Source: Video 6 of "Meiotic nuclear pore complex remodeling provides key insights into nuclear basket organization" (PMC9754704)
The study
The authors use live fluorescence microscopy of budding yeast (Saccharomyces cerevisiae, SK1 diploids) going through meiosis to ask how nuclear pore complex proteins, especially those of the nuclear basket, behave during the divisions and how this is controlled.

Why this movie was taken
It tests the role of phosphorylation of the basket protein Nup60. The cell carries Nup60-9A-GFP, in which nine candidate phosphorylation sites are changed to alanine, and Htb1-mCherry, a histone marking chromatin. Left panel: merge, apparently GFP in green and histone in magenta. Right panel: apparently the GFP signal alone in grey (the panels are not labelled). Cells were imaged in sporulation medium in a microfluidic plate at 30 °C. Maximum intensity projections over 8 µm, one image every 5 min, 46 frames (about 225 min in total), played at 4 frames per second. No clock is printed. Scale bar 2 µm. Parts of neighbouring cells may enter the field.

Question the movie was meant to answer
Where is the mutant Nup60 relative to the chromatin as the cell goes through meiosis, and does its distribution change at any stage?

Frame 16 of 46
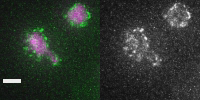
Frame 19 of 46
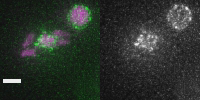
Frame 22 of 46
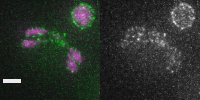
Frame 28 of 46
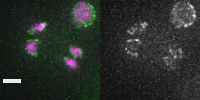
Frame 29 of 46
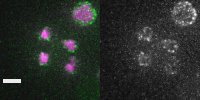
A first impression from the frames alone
Meiosis II transfer of Nup60 proceeds without the nine sites, so the two redistributions can be separated. Seen: Nup60-9A is concentrated between the four chromatin bundles at frame 19, the central rim breaks up by frame 22, and by frames 24 to 28 puncta surround the gamete nuclei. The same mutant protein showed no clear release at meiosis I. Inference: a second mechanism strips or exchanges the basket protein at meiosis II, for example other phosphosites, loss of another binding partner, altered membrane, or pore disassembly. Direct movement of some whole pores is an alternative.

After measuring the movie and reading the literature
Pore protein reaches gametes without its phosphorylation sites
In one dividing yeast cell, a nuclear pore basket protein that cannot be phosphorylated at nine sites still leaves the discarded part of the nucleus and surrounds the four future spore nuclei, as the source paper already reports.

What is missing comes first: no 9A cell here carries a core pore marker, no old 9A protein was followed, and there is one 9A movie. The claim is therefore about 1 of 1 cell; the wider statement for the mutants is the paper's.

When budding yeast makes spores, the second meiotic division leaves four gamete nuclei and a central remnant that is destroyed. Core pore proteins mostly stay in the remnant; basket proteins such as Nup60 appear on the gametes. The question is whether Nup60 still does this without nine phosphorylation sites.

In this cell it does. The central signal falls from 89 to 22 between frames 19 and 24 and the gamete signal rises from 32 to 42. The centre-to-gamete ratio reverses from 2.4-3.4 to about 0.5 for every mask tried. The neighbour nucleus is stable and nothing clips. The reversal occurs in wild-type Nup60, Nup2 and Mlp1, more weakly in the membrane-helix mutant, and not in core Pom34: 4 of 4 basket movies and 0 of 1 core movie.

One measurement goes against a simple transfer. The centre loses more signal than the gametes gain (18.1k against 6.9k; 29.3k against 18.2k with a wider mask). Projection and mask overlap contribute, and wild type has the same shortfall, but partial loss with some new synthesis is not excluded. For Nup2 the paper followed old protein and saw it return.

The other half of the contrast, "no clear release at meiosis I", cannot be settled from this projection. The rim peak falls about as much in 9A as in wild type and hardly at all in Pom34, one cell each, which suggests some release. The paper's single-slice index in this cell is 1.56, against 2.12 in wild type, but core proteins that stay also reach 1.38-1.54. Release is significantly reduced in the paper's 82 cells; whether any remains is unclear.

The source paper states the finding in the title of Figure 6 and in the Results, citing this video: meiosis II detachment and return occurred normally for all phosphomutants, so the two events are mechanistically separable. The 2019 paper described the wild-type transfer. Nothing is left as new. What is untested is the driver of the second release, and I found no count of meiosis II transfer in 9A cells in the parts read. The score is low.

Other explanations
1. WHOLE PORES MOVE. For: some Pom34 signal lies over gametes (mean 26-28). Against: Pom34 centre/gamete ratio stays 1.8-2.8 at frame 26; Nup2 and Pom34 separate by SIM. Needs two colours in a 9A cell: not run. About 3% as main cause.
2. DEGRADATION PLUS NEW SYNTHESIS. For: central loss exceeds gamete gain; raised by reviewers. Against: wild type shows the same shortfall; total falls only 10%; pre-existing Nup2 returns. Needs tag exchange on 9A: not run. About 6% as main cause; a partial contribution is not excluded.
3. RESIDUAL PHOSPHORYLATION at other Nup60 sites. A sub-form of the best explanation. For: 9A removes only nine sites, and its rim peak still falls at anaphase I. Against: 9A shows almost no visible mobility shift in metaphase I arrest (Fig. 5G), but that is not meiosis II. Open.
4. FOCUS, BLEACHING OR SCALING. Against: stable neighbour, no clipping, opposite result in Pom34. Under 1%.

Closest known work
PMC9754704 (source, opened): same cell, same observation, same conclusion; nothing is left as new.
PMC6711709 (King 2019, opened at passages): wild-type Nup60, Nup1 and Nup2 return to gamete nuclei while core pores stay out; no phosphomutant.
PMC7529410 (2020, opened at passages): pores sequestered in the GUNC, Nup2 an exception; no Nup60 phosphorylation test.

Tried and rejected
Automatic chromatin-overlap fraction: rejected because histone left in the central compartment at frames 18-21 counted as chromatin. Core/rim ratio for meiosis I: it did not rise even in wild type, so its null result carries no weight. CV at meiosis I: drops equally in 9A and wild type. Same-molecule transfer by mass balance: does not close. My first draft called the meiosis I premise simply overstated; narrowed after seeing that core proteins also reach 1.38-1.54. Bleaching, clipping and repeated frames rejected.

